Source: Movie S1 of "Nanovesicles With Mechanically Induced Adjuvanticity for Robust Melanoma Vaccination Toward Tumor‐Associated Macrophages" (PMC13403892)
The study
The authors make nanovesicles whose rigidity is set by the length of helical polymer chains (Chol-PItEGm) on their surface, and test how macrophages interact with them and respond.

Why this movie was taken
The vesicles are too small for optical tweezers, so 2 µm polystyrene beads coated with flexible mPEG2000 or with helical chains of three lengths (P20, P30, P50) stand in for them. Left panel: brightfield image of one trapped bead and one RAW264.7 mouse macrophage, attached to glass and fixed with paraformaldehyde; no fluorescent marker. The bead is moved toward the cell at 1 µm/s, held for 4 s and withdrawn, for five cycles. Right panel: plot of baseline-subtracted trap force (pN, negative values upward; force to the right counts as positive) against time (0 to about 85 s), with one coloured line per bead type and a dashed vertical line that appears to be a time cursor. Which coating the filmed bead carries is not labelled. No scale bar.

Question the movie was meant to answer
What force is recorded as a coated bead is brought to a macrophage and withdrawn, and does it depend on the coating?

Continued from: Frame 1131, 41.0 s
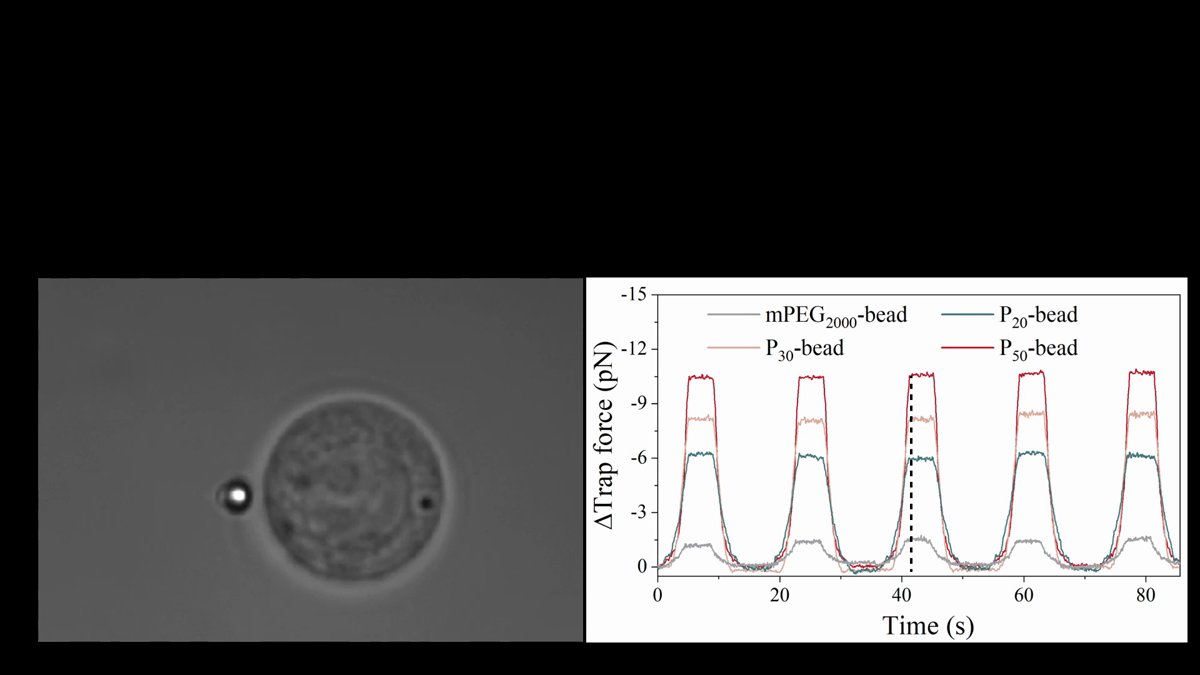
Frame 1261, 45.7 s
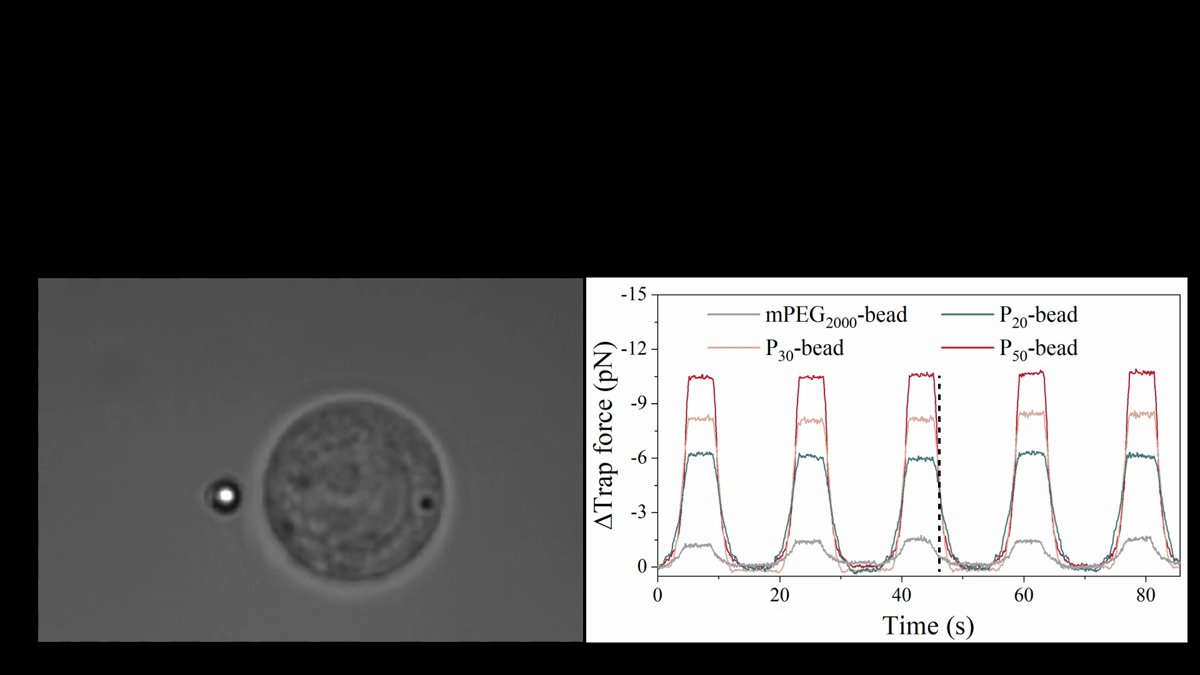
The macrophage ends its third encounter as it ended the first two, releasing the bead without sticking or changing shape. The bead is held for about 4 s, starts back near 44.5 s and has retreated about a micron, with no obvious lag and no strand or bulge drawn from the cell margin.

The plateaus stay level through the hold, so the crosslinked surface shows neither creep nor growing adhesion. By the plot's clock, near 46.1 s, the helical traces have fallen to about −4 to −5 pN: P50 has lost over half its load and P20 much less. mPEG2000 eases off roughly a second before P50, probably a timing difference between separate recordings.

Fixed fibroblasts have a modulus near 18 kPa (PMC5359366). If this macrophage is at all similar, 10 pN should dent its cortex by only tens of nanometres or less. An unchanged margin is therefore weak evidence against contact, but cortex compression cannot explain a force decay over a micron. Trap compliance is also an unlikely explanation, because the bead itself visibly moves away.

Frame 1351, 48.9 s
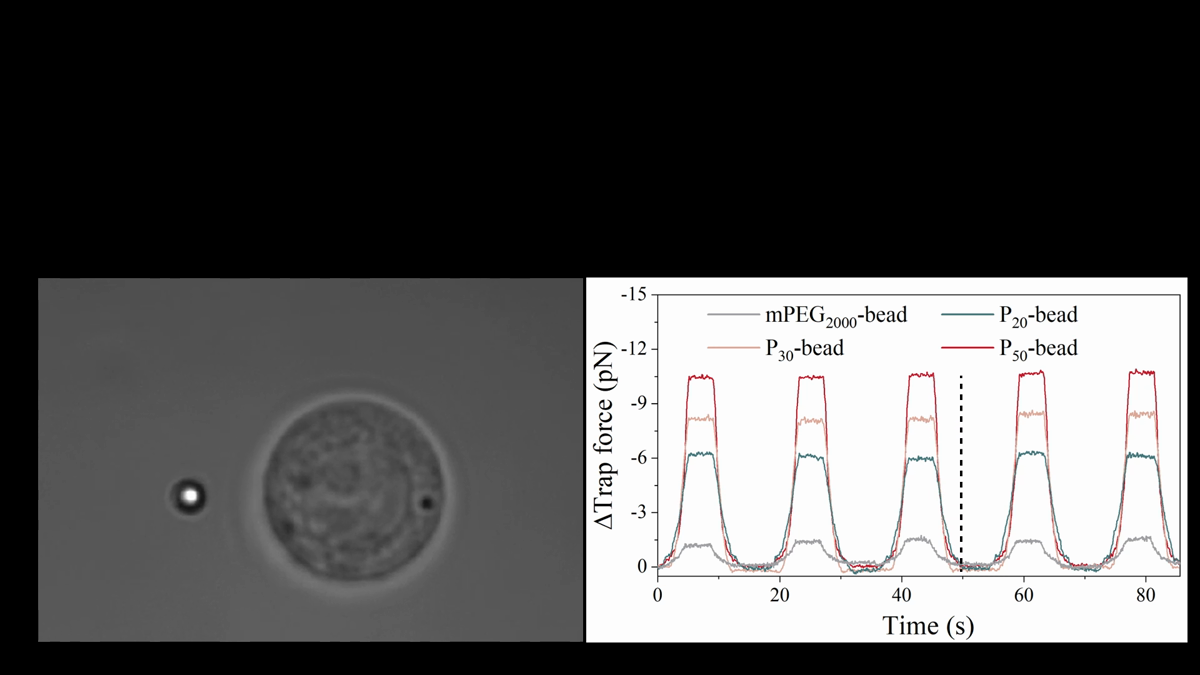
The macrophage is clear of the bead for the third time, with nothing visibly left attached or pulled out. The bead recedes evenly by about 3 µm, with no lag or jump of the kind a stretching membrane tether might cause. The crosslinked margin stays as it was.

On the plot's clock, now about 0.7 s ahead, P20 fades smoothly from roughly −4 to −5 pN to near zero, again outlasting P50. P20 then dips past zero less than it did after the second encounter, which supports drift rather than adhesion. mPEG2000 also settles slightly nearer zero.

Three matching releases make progressive bonding or surface wear unlikely. P20's tail reaches more than 3 µm from the hold position, nearly the full stroke, and that is probably too far for chains plus a typical glycocalyx (usually under a micron). Optical disturbance or unseen protrusions remain likelier, though no protrusion is visible.

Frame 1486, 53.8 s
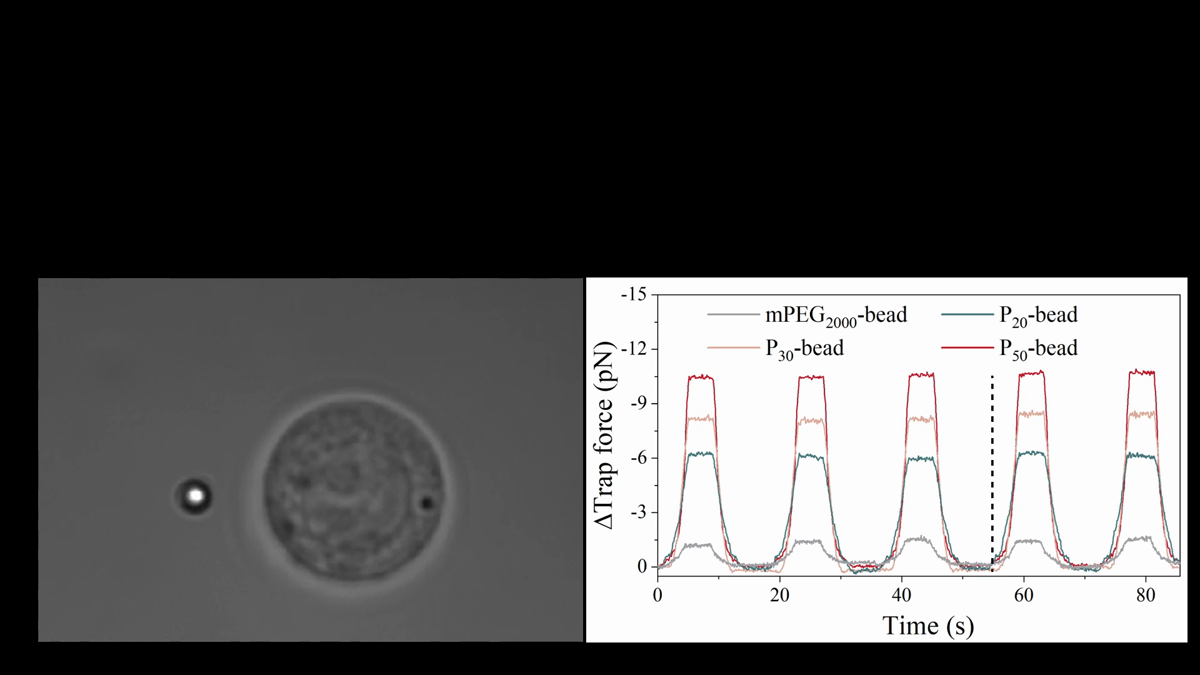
The macrophage rests between encounters and then starts its fourth, with nothing carried over from the first three. The bead stays parked for most of this interval and sets off toward the cell only at about 53.3 s, covering roughly 0.5 µm. The crosslinked margin is unchanged, and no strand or protrusion crosses the gap.

While the bead is parked, all four traces lie flat within a few tenths of a pN of zero. A stretched bond, or a dented cortex recovering slowly beside the bead, could have made them drift, and neither is detectable. P20 now rests closer to zero than in the previous pause, so the resting levels wander rather than build up.

The cursor, near 54.8 s, marks the point where P20 and P50 are just leaving baseline, while P30 is still flat. The cursor does not run at a fixed rate: it slightly trailed the movie in the first cycle, slows during holds and now leads by about a second. Even so, its readings at the bead's starts and stops have matched the traces' turns to within about half a second. Misalignment is therefore a weak explanation for force at this distance.

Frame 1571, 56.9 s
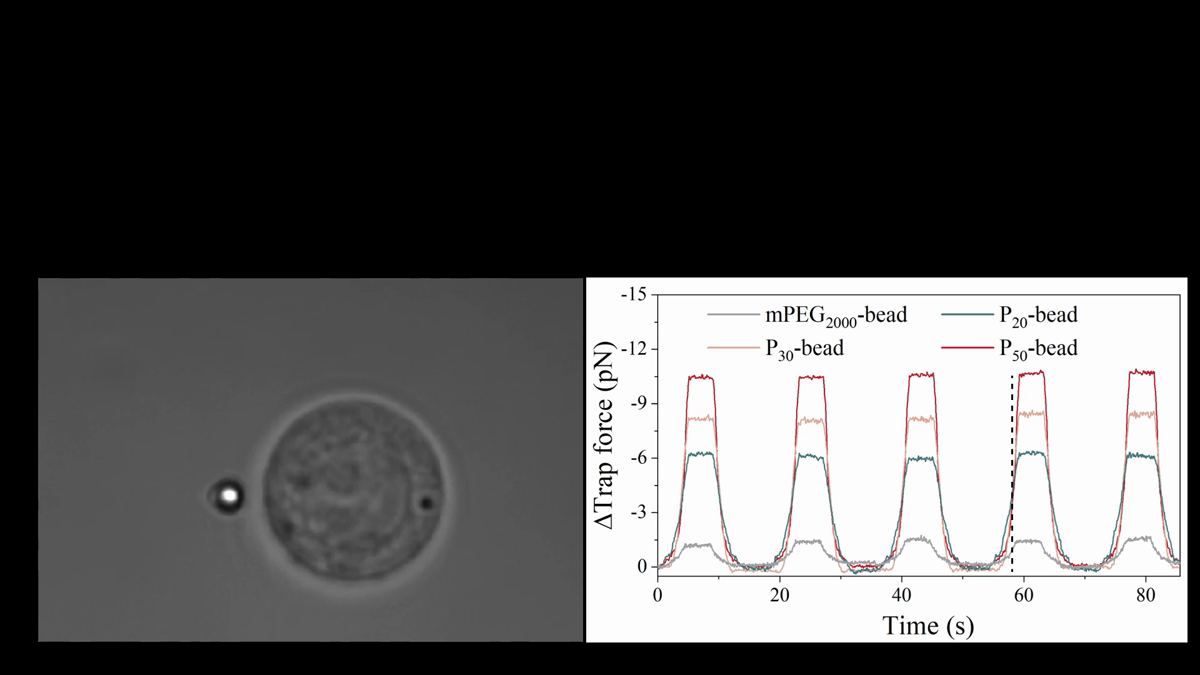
The macrophage is approached for the fourth time and again only presents a passive surface: its margin neither dents nor reaches out. The bead advances about 3 µm at a steady 1 µm/s without visible slowing, and a gap of roughly half its apparent diameter remains.

During this advance the cursor, near 58.1 s, climbs through the gentle far part of the force into the start of the steep part. P20 leads again, and P50 has nearly caught it near −3 to −4 pN, while mPEG2000 has risen only slightly. The order matches earlier approaches, so repeated presentation has not visibly altered the fixed surface.

The steep part of P50 amounts to only about 6-12 pN per micron, roughly a hundred or more times softer than expected for a fixed, kilopascal cortex. A micron-deep soft layer, unresolved protrusions or optical disturbance fits better than cortex indentation. The bead's outer fringe again becomes uneven near the cell, which keeps the optical explanation open.

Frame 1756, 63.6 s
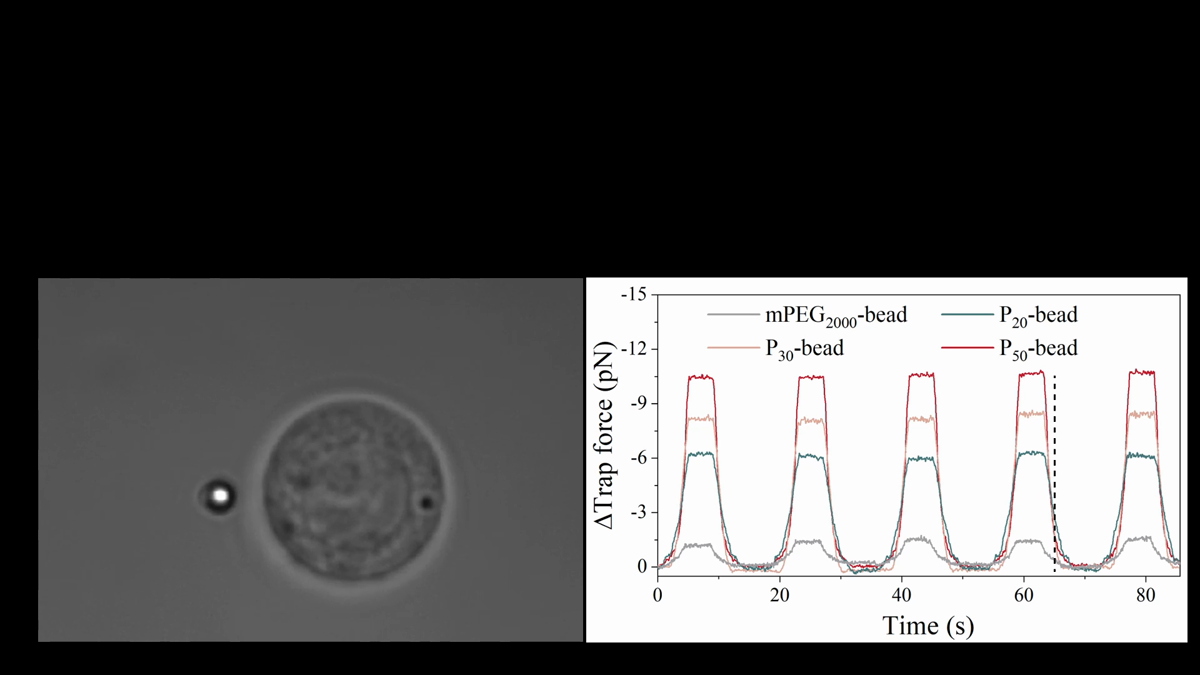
The macrophage goes through its fourth encounter without sticking, so a 4 s hold still leaves no lasting attachment. The bead covers its last 0.7 µm or so, is stopped by 58.0 s, stays put until about 62 s, then recedes roughly 1.5 µm by now. Nothing is drawn out from the fixed margin.

On the plot's clock the loads level off as the bead stops and start falling at about 63.4 s, just as it leaves. By 65 s P50 has dropped to about −2 pN and P20 lies slightly above it. Rise and fall are nearly mirror images, so the load depends on position, with little of the hysteresis that bond formation would add.

The helical plateaus are about 0.1-0.3 pN higher than in cycle three. P20's go up and down between cycles, which suggests drift or small position errors more than a changing surface.

Aldehyde-fixed surfaces can be sticky to bare particles, so if the surfaces do touch, the polymer layer is probably what prevents adhesion.

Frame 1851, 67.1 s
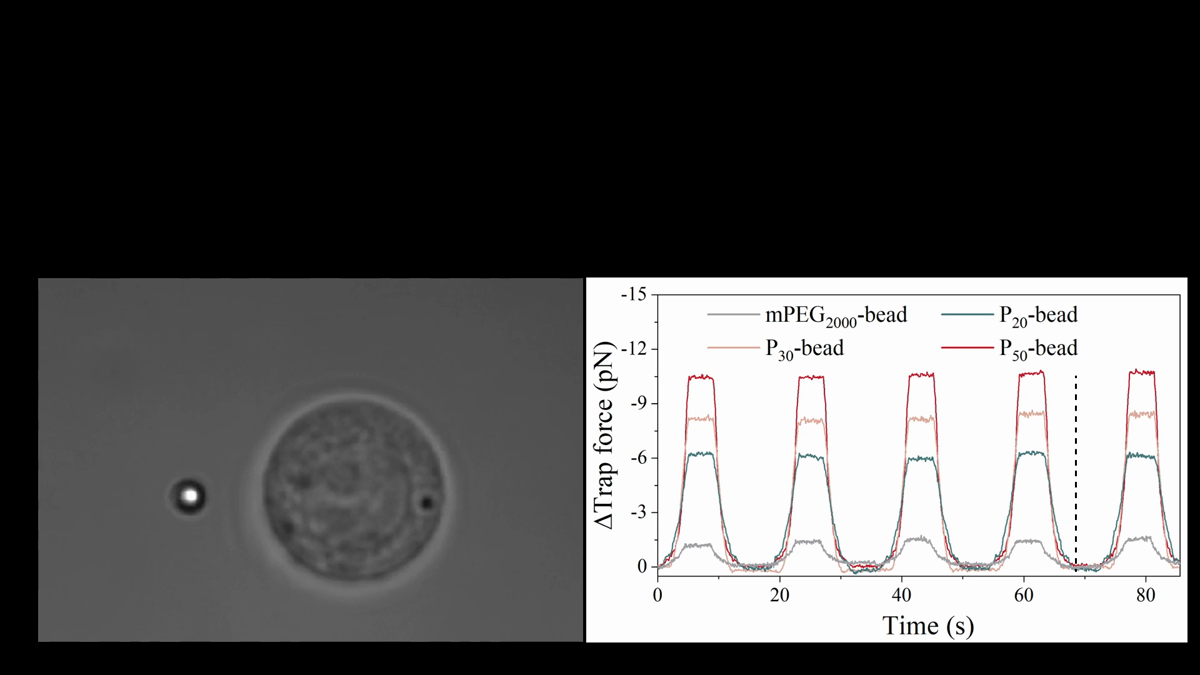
The macrophage is free of the bead for the fourth time and shows no lasting trace of the encounter. Its fixed margin keeps its shape, and no strand crosses the widening gap. The bead recedes almost 3 µm at an even pace and is parked by about 66.5 s, without the slowing or recoil a stretching or breaking attachment might cause.

On the plot's clock, now about 1.5 s ahead, P20 and P50 fade smoothly to baseline by roughly 67.5-68 s, around when the bead stops. P20 again outlasts P50, still near −0.5 pN more than 3 µm from the hold position, too far for chains and a typical glycocalyx. Unseen protrusions or optical disturbance remain likelier.

P30 now rests nearly at zero instead of about 0.2 pN past it. That shift has the same direction as the 0.3 pN rise in its fourth plateau but is smaller, so baseline drift could explain only part of the rise. P20 does not follow this pattern: its plateau rose although its resting level did not shift the same way.

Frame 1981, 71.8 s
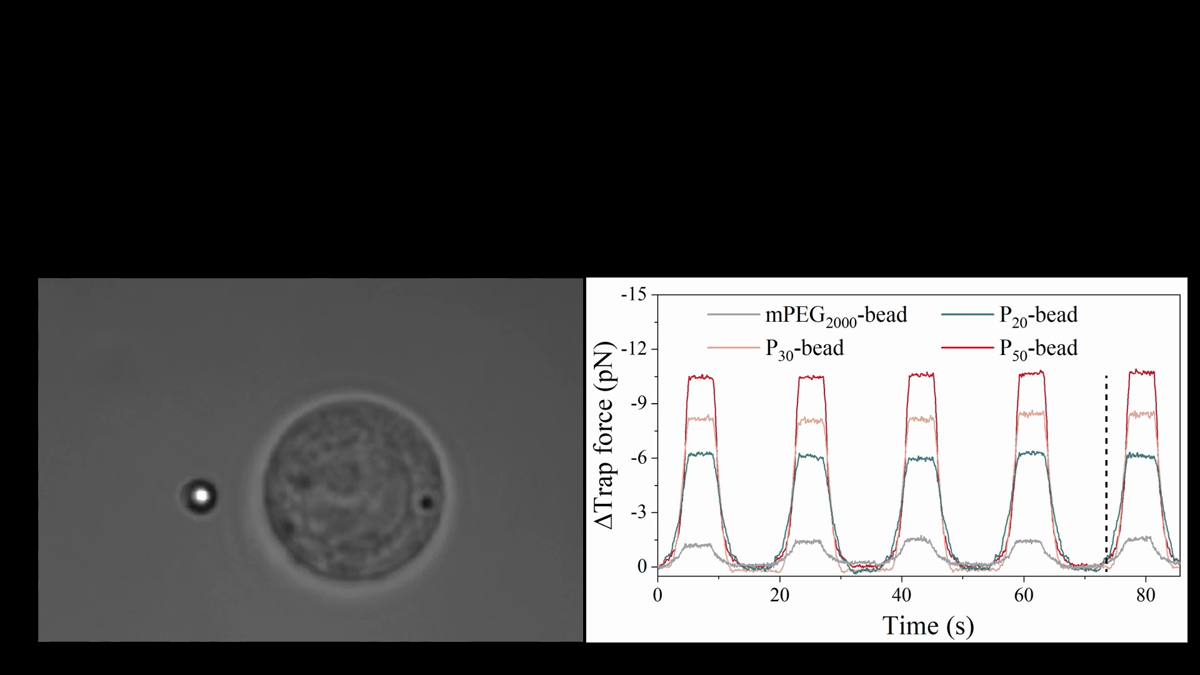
The macrophage rests after its fourth encounter and is then approached for the fifth time, still passive. The bead stays parked until about 70.8 s, then advances roughly 1 µm at the drive speed, leaving about one bead width to the fixed margin. The outline does not change, and nothing reaches across the gap.

On the plot's clock, near 73.5 s, P20 and P50 have just left baseline, to about −0.5 pN or less, having begun to lift close to when the bead set off. P30 is still flat. If polymer reach set this onset, P30 should fall between P20 and P50, yet it again comes last. Starting distance or the particular cell probably matters more, though only one of the four recordings is filmed.

The resting levels stay within about 0.2 pN of zero and wander slightly during the pause, as baseline drift would. Neither cell nor trace shows slow recovery from the fourth encounter.

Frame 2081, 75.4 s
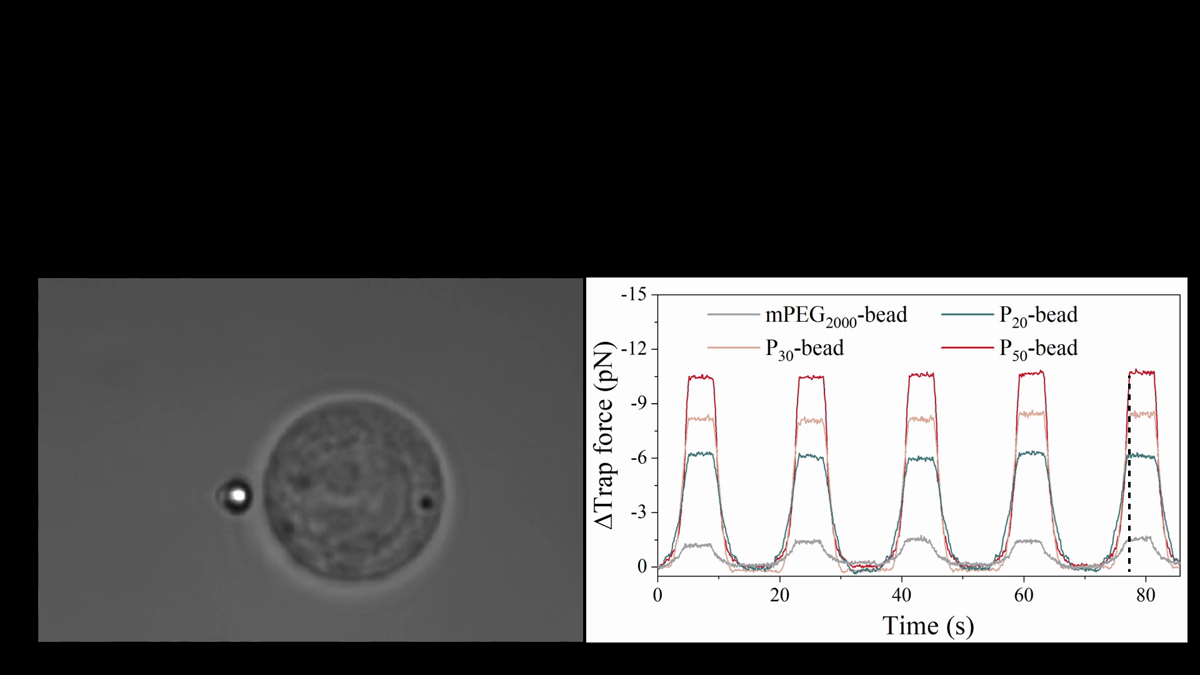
The macrophage meets the bead for the fifth time as passively as before: its fixed margin neither dents nor cups the particle, and its granules stay put. The bead advances about 3 µm at close to the drive speed and stops at about 75 s, a fraction of its width from the cell edge.

On the plot's clock, now about 1.8 s ahead, P20 levels off near −6 pN, slightly before P30 and P50 reach about −8.4 and −10.7. mPEG2000 again lacks a steep phase. All the beads are the same size, so optical disturbance by the cell should affect them similarly; the coating ranking close in therefore implicates the polymer layer, unless hold gaps or cells differed between recordings.

P50's plateau has risen by only about 0.3 pN over five cycles, while P20's has just fallen back. That mixed pattern fits small position or baseline drift better than a progressively altered cell surface.

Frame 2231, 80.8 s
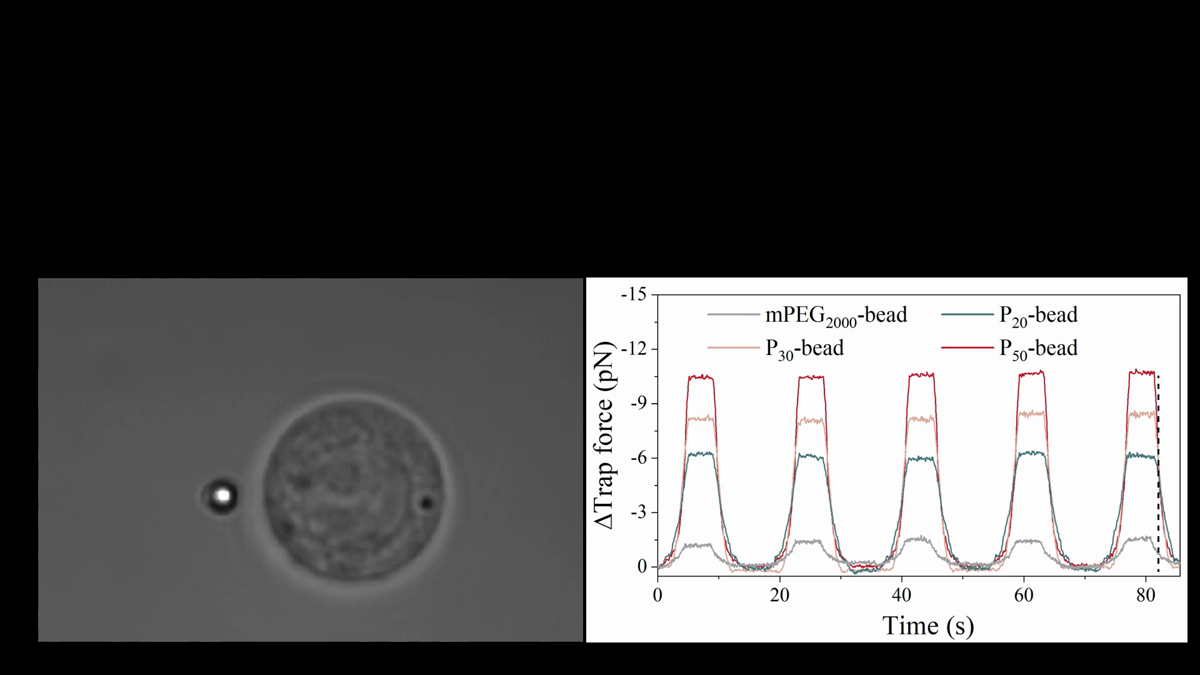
The macrophage releases the bead for the fifth time without visible sticking, so repeated 4 s holds still build no lasting attachment. The bead stays put until about 79.5 s, then retreats roughly 1.3 µm at near the drive speed. The crosslinked margin neither follows nor bulges.

During the hold P50 and P30 are level, while P20 sags and mPEG2000 creeps up by about 0.2 pN each. These small opposite trends fit drift better than shared stress relaxation or growing adhesion. P50 then falls steeply, with no rupture step.

At the cursor, near 82 s, P50 and P20 still read about −5 to −6 pN, more than at similar retreats before. This is probably a timing effect rather than adhesion: the cursor stood near 81 s when the bead left, about half a second before the traces begin to fall. Force at a given distance can therefore be compared only to within about half a micron.

